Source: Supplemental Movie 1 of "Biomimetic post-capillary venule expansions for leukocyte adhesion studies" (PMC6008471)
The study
The authors film leukocytes in brain-surface vessels of living mice, then build microfluidic channels of similar scale to test how flow forces, other blood cells and surface molecules affect leukocyte adhesion.

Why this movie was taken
It is the in vivo observation used to guide device design. Anaesthetised Ubiquitin C-GFP reporter mice were imaged through an open cranial window within five days of implantation, when the pial vessels are inflamed. Two-photon resonance scanning of a single plane (2D + time), 20x water lens, 860 nm excitation. The GFP reporter labels cells broadly; the authors use it to follow leukocytes and endothelial cells. A vessel dye was also injected, but only one colour (cyan) is seen in the frames supplied; it is presumably GFP, though no label says so. Single panel, field about 456 x 456 µm, scale bar 50 µm. Images were taken every 71 ms; playback is stated as 1X speed. No clock is printed; many file frames are repeats.

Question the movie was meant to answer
How do leukocytes behave in inflamed pial vessels, and where, if anywhere, do they adhere?

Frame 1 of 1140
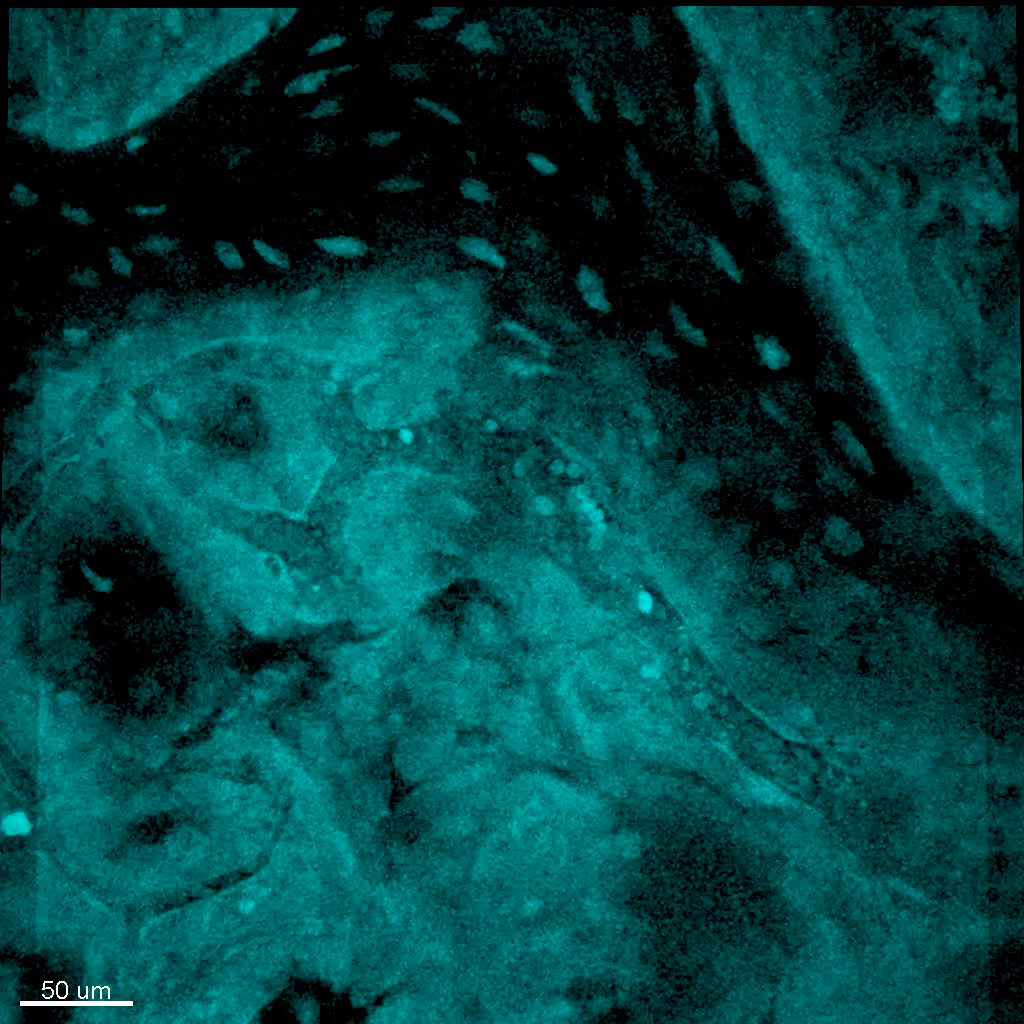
This is the inflamed surface circulation of a living mouse brain, where leukocytes travel among red cells through vessels lined by endothelium. In inflamed venules generally, activated endothelium displays selectins that let leukocytes tether and roll, then integrin ligands such as ICAM-1 and VCAM-1 that let them arrest; shear opposes attachment, while red cells help push leukocytes toward the wall. The movie asks whether and where that capture happens here.

In the close-up, a small vessel runs obliquely, about 20 µm across in its clearest stretch. GFP-bearing endothelium probably forms the thin lines along its sides, and its dim, granular lumen fits packed red cells, which carry little reporter. Compact, rounded GFP-bright cells of roughly leukocyte size lie along its course, with a beaded cluster near its upper end, though the reporter alone does not prove their identity.

The broad dark band above is probably a larger vessel, its scattered spindle-shaped bodies most likely endothelial cells aligned with its axis, although perivascular or meningeal cells are possible. The surrounding haze is GFP-expressing tissue.

Leukocytes therefore appear to be present in or beside the small vessel, but one frame cannot separate arrested cells from rolling or freely flowing ones, nor give the flow direction.

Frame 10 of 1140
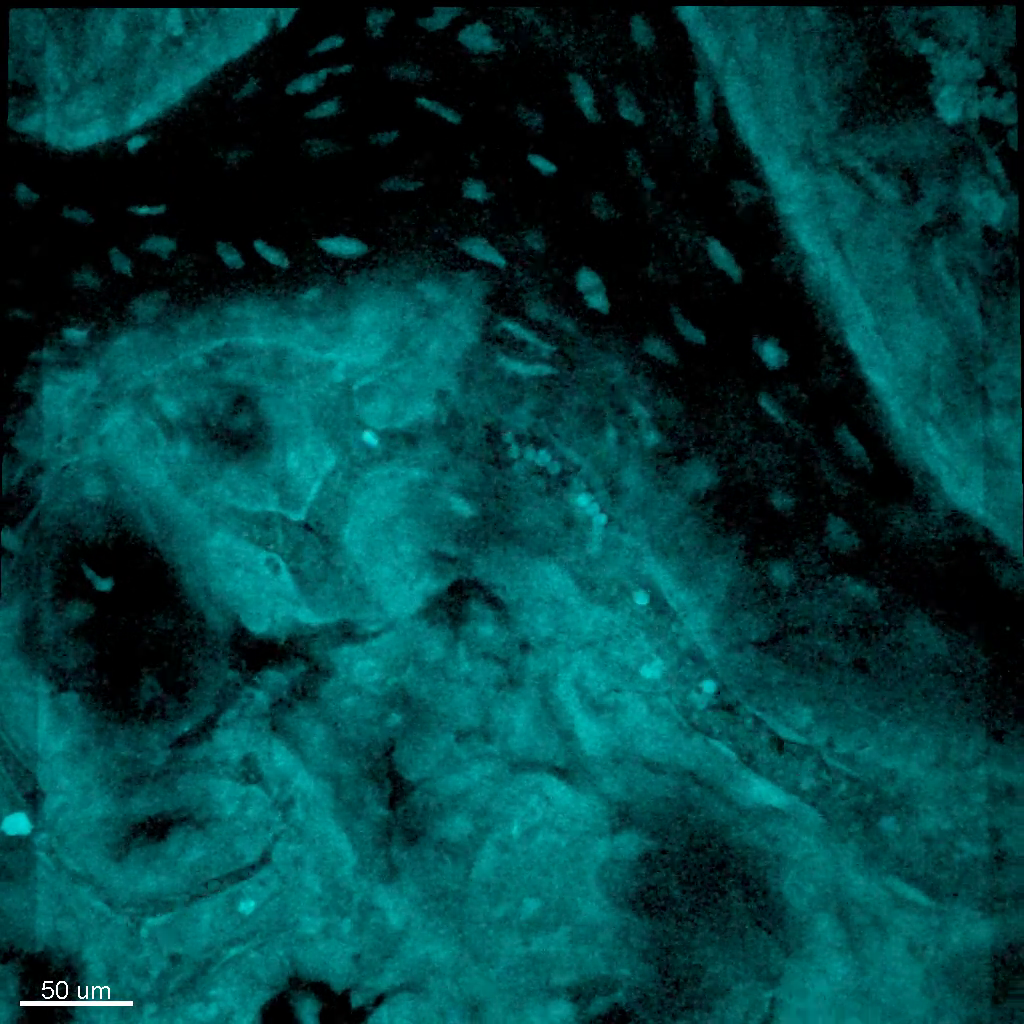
Leukocyte behaviour in the small vessel now divides into held cells and passing cells. The beaded cluster at the upper end keeps its place while isolated bright cells appear at different points further along the lumen. A cluster that stays put in moving blood is probably bound to inflamed endothelium, plausibly through selectin tethers and integrin bonds, although GFP cannot show which.

The passing cells are probably carried too fast to form lasting bonds. Successive positions fit transport away from the cluster, but a cell cannot be matched with certainty between images, so direction and speed stay provisional.

Just above the cluster, the rounded cells shift and by the end form a close row. They may be slowing or rolling as they approach the held group, or new arrivals may be stopping there; focus changes could contribute. A rounded cell beside the mid-vessel also stays put, but may lie outside the lumen. The spindle cells of the large vessel keep their positions, supporting their reading as wall or perivascular cells.

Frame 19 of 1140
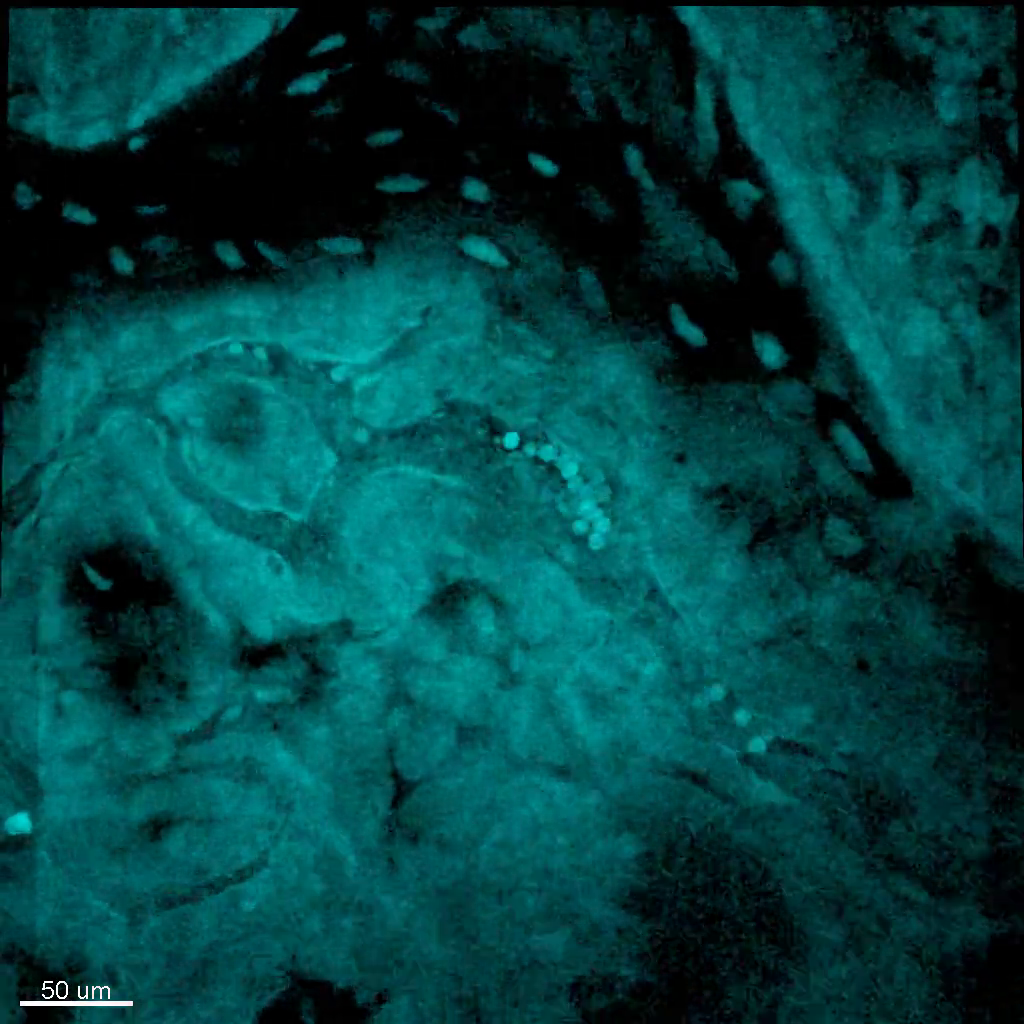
The held leukocytes now resolve as a chain of about a dozen or more rounded cells that curves along a bend and keeps its place despite moving blood, as expected of firm attachment to inflamed endothelium. The optical plane shifted: many spindle cells of the large vessel's wall left view while smaller vessels beside the chain came into view. The chain's fuller look is therefore probably better sectioning, which weakens my earlier idea of new arrivals stopping.

Passing cells are clearer too. Two kept similar spacing as they swept downstream from the chain, moving about 70–80 µm per step, roughly 1 mm/s if distinct images are 71 ms apart. At that speed, bonds have little time to form.

A narrow channel now leads into the chain's upstream end, so leukocytes probably catch where small branches feed a bending, wider venule. Disturbed shear or red-cell crowding could favour capture there, but that remains a guess. Other cells downstream sit in new places, but the focus shift prevents tracking them.

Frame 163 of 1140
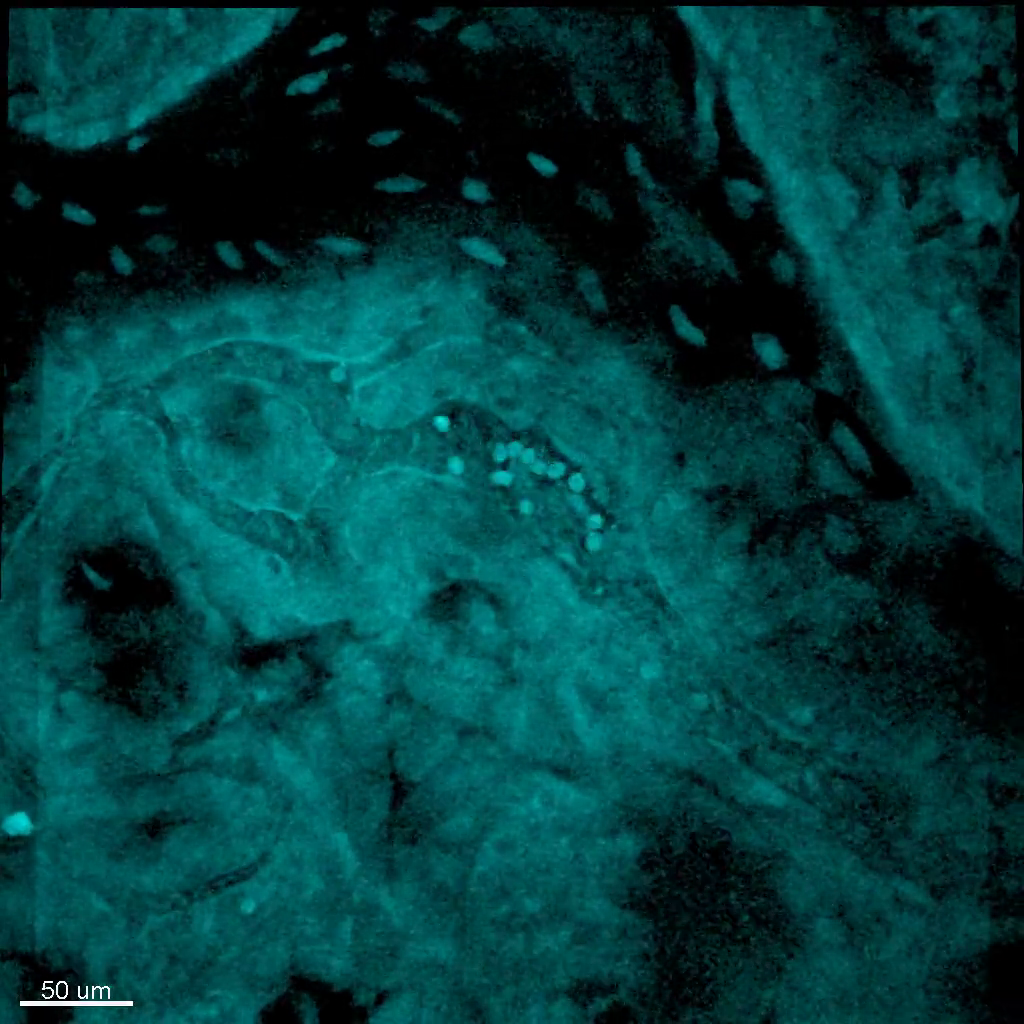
The outer wall of the bend holds a few leukocytes for seconds while most others stream past them. One cell settles near the upstream end of that wall by about frame 31 and keeps its place in every image until about 161, roughly 4.6 s, creeping only about 6 µm. A touching row further along the same wall persists until about frame 112, its cells advancing only 3–4 µm/s. Freely carried cells would have travelled millimetres in that time, so these were attached: the first nearly arrested, the row rolling very slowly, probably on integrin bonds added to selectin tethers.

The rest of the group packs, loosens and spreads across the lumen because its members are mostly in transit. The spindle cells of the large vessel stay in place, so focus does not explain this. By the end the held cell has begun to let go, so its attachment was temporary.

The capture site lies where the lumen widens from roughly 20 to about 40 µm. In microchannels, leukocytes reach the wall best just beyond a similar sudden expansion (PMC2740820), so geometry may favour capture here, though locally stronger endothelial activation is not excluded. Two leukocytes now at the upstream mouth fit continued supply from the branches.

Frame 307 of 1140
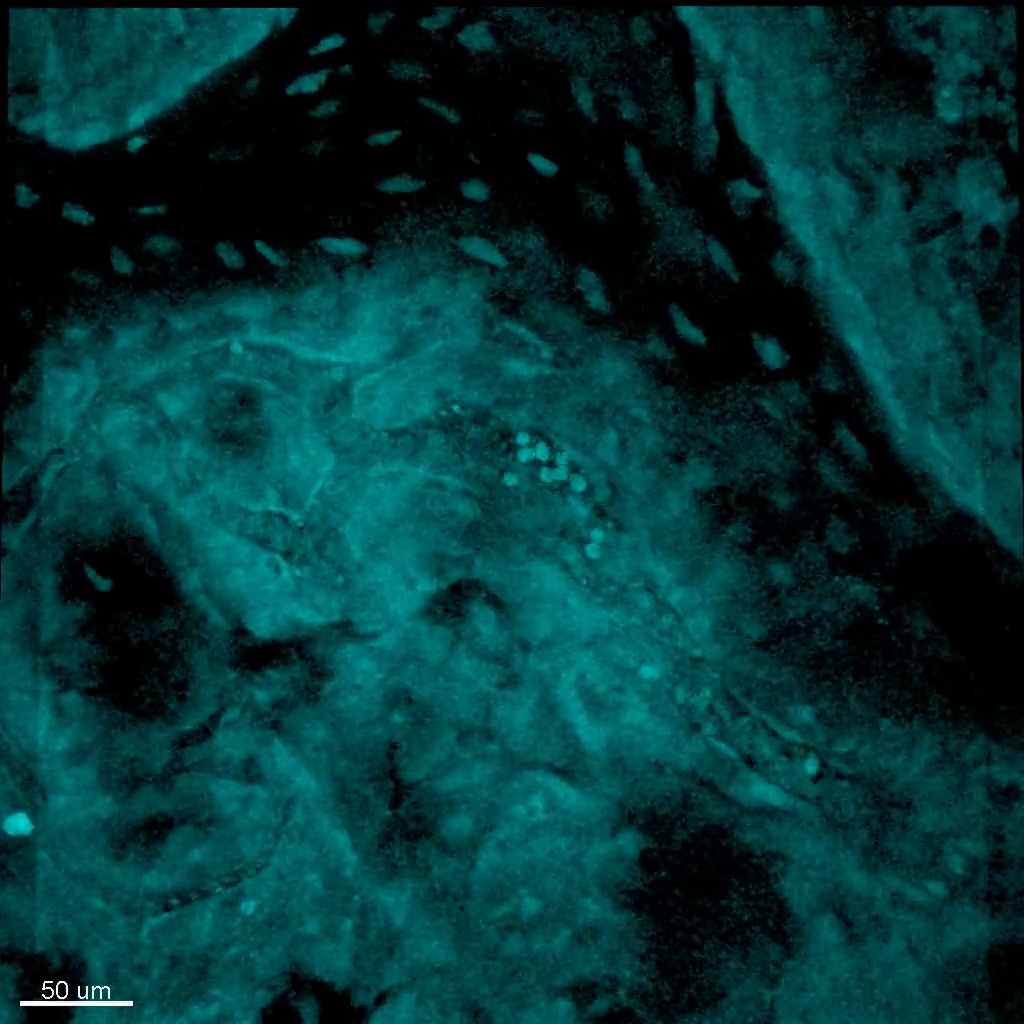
The outer wall gives up its long-held leukocyte and now turns cells over quickly, while a bolus of others sweeps through. Just after frame 161 that cell leaves, and the same few micrometres of wall are then used again and again by cells that stay only about 0.3–0.6 s (for example 211–227, 245–257 and 291–303). Recapture at one spot suggests the wall there remains adhesive, or that flow keeps delivering cells to it; the bonds just do not last.

Around frames 199–207 more than a dozen leukocytes crowd the bend. Within two to four images many are gone, and a dense group of ten or so lies roughly 150 µm downstream, moving on by the next images. That clearance in under 0.3 s shows that most of the crowd was carried or barely bound. Leukocytes therefore travel partly as loose groups, perhaps bunched by slowed cells or by pulsed supply, though individuals within the crowd cannot be matched.

A touching pair about 115 µm beyond the capture site also stops for four images near 297–303 and then moves on, so brief pauses are not confined to the bend. Cells recurring in the upstream branches support continued supply. The rounded cell beside mid-vessel stays fixed just outside the flowing lumen, so it is probably not an arrested blood cell.

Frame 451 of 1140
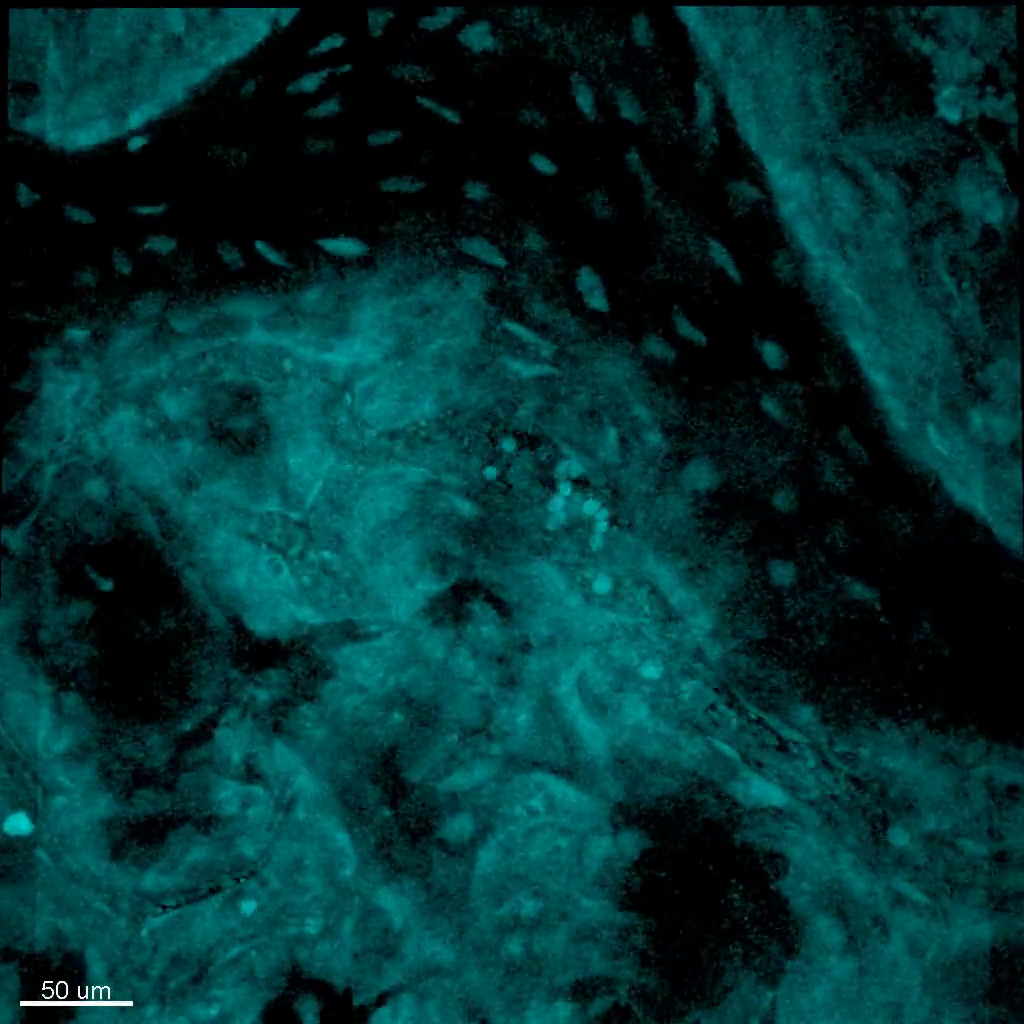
Wall attachment becomes long-lived again while loose groups of leukocytes keep passing. A cell stops on the same part of the outer wall by about frame 323 and is still there at the end, roughly 4.5 s later, moving only about 1 µm; it dims slightly as the focus drifts. Around it, occupancy of the bend swings widely: about ten cells thin to five while a small clump appears far downstream, then string out in near single file, regroup, dwindle and return as a dozen or so.

From about frame 425 a stack of touching cells also holds further along the outer wall, the same stretch that carried a slow row at the start. It loses members near 443 and refills, ending as a curved chain with an almost clear lumen beyond.

Arrest for seconds and rapid transit therefore coexist, set apart mainly by whether a cell contacts the outer wall of the widened segment. Chains could form when a slowed leukocyte holds up those behind it; leukocytes can also tether to one another through L-selectin and PSGL-1. Neither is resolved here, and pulsed supply would also bring cells in groups. The rounded cell beside mid-vessel remains fixed. The slight focus change brings in more large-vessel wall cells, so the latest counts may be partly inflated.

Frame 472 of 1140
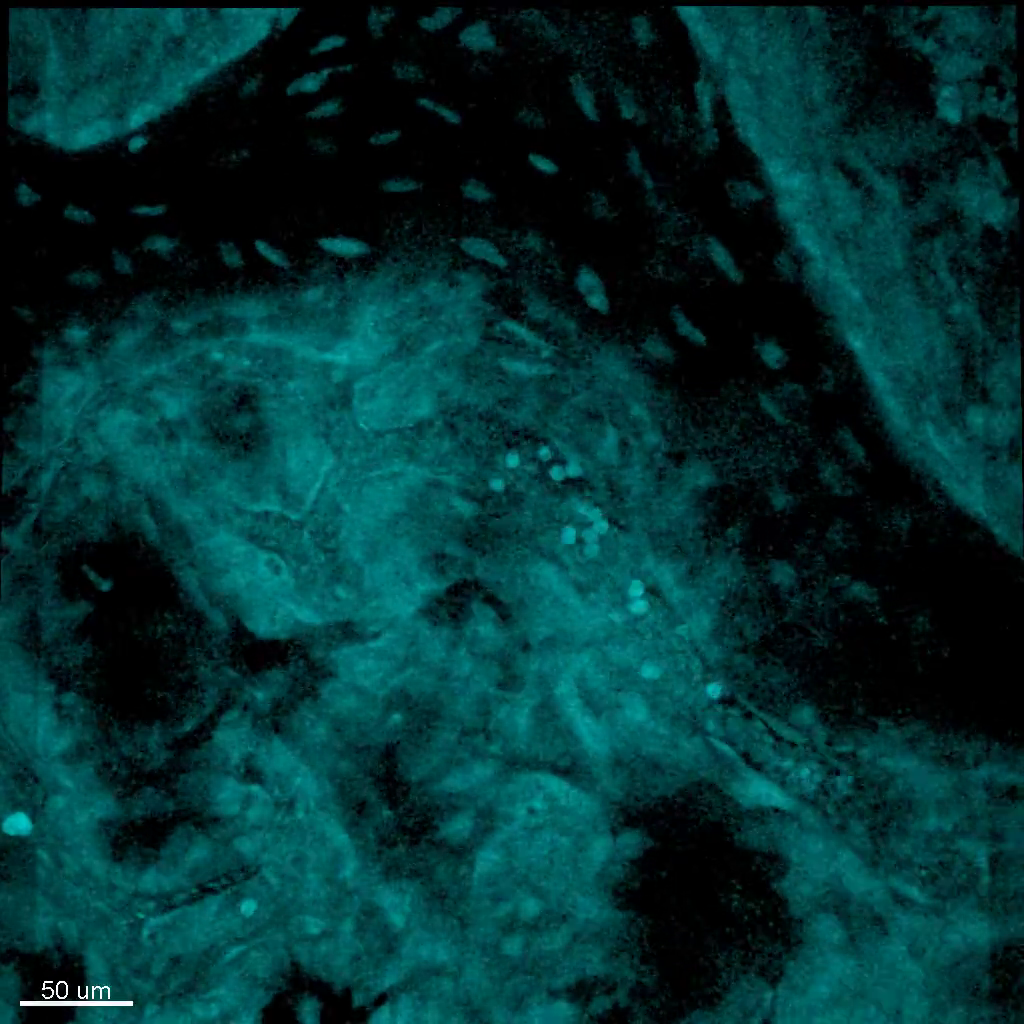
A short row of about five leukocytes holds its place at the bend while others pass. It lies in single file along the outer wall, with nearly the same spacing, in every image from about 453 to 469, roughly 0.6 s, and its downstream members were already in place a little earlier. The cell held further upstream on the same wall also stays. Meanwhile, cells further downstream appear singly or in pairs at new places in almost every image. At roughly 1 mm/s, freely carried cells would have crossed hundreds of micrometres in that time, so the row is probably bonded to the wall, by brief arrest or very slow rolling.

Leukocytes then come in from the upstream branches and gather around the row, bringing the bend to about a dozen. By the end the row's two brightest, upstream cells have gone, three or four cells remain near its downstream end, and a bright touching pair lies just beyond. The pair is probably those two cells, torn loose together and carried about 40 µm in one image. Arriving cells may have dislodged them through collisions or altered shear, but their departure could also be ordinary bond failure. This row's attachment is therefore transient.

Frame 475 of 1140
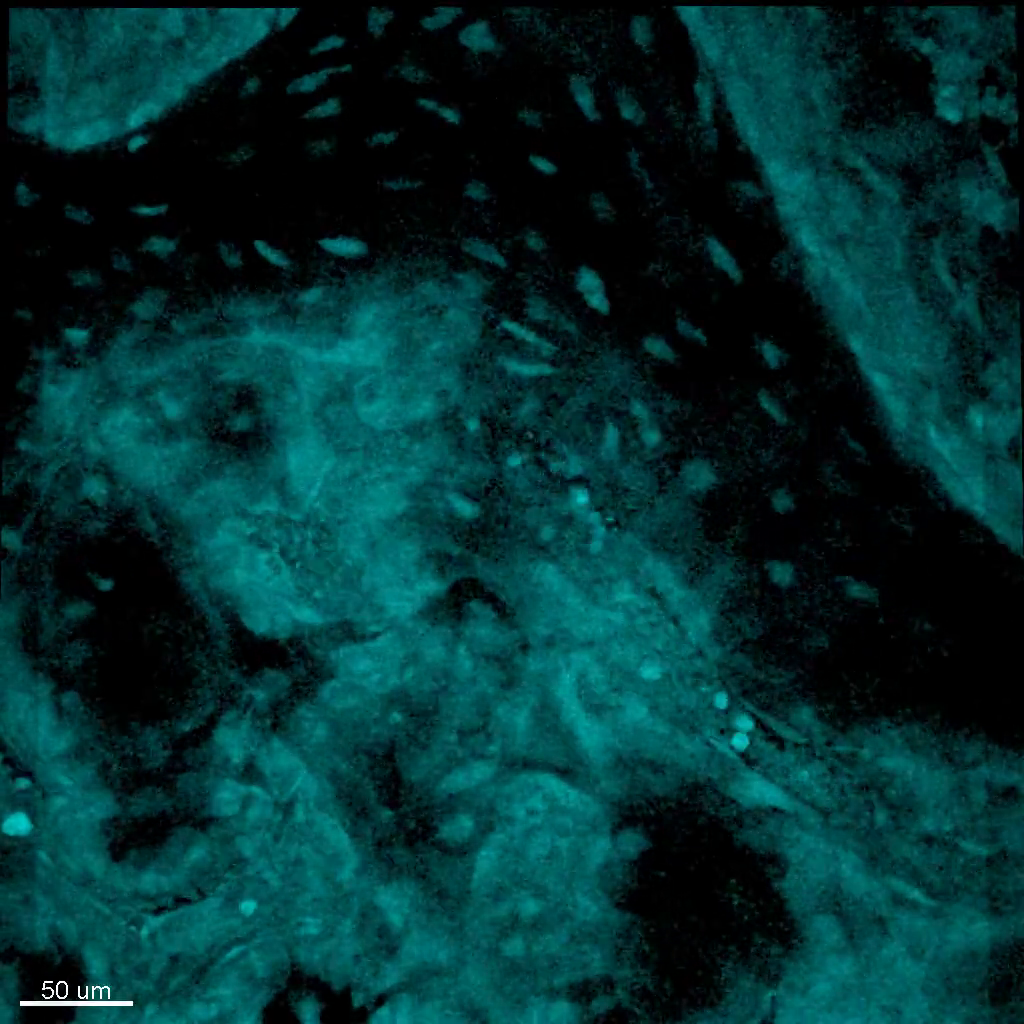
The two populations separate clearly: some leukocytes are carried off by the flow while a few stay at the bend. A touching pair just beyond the bend is probably the same pair that now lies about 75 µm further along the vessel, still together and nearly in the same orientation. That matches the earlier step size and so the roughly 1 mm/s estimate, a speed at which free cells have little time to bond. Staying paired suggests shared streamlines, or possibly leukocyte-to-leukocyte tethering. The single cell that had been ahead of the pair now has a counterpart just behind it, only about 5 µm from the old position, so it was probably slowed and overtaken, or else replaced.

At the bend, about eleven cells fall to about half, leaving a short row of three along the outer wall close to where cells sat before, probably still bound there. The cell further upstream on that wall also keeps its place. The focus has moved too, bringing in more large-vessel wall cells, so some dimmed leukocytes may only be out of plane. The rounded cell beside mid-vessel remains fixed.

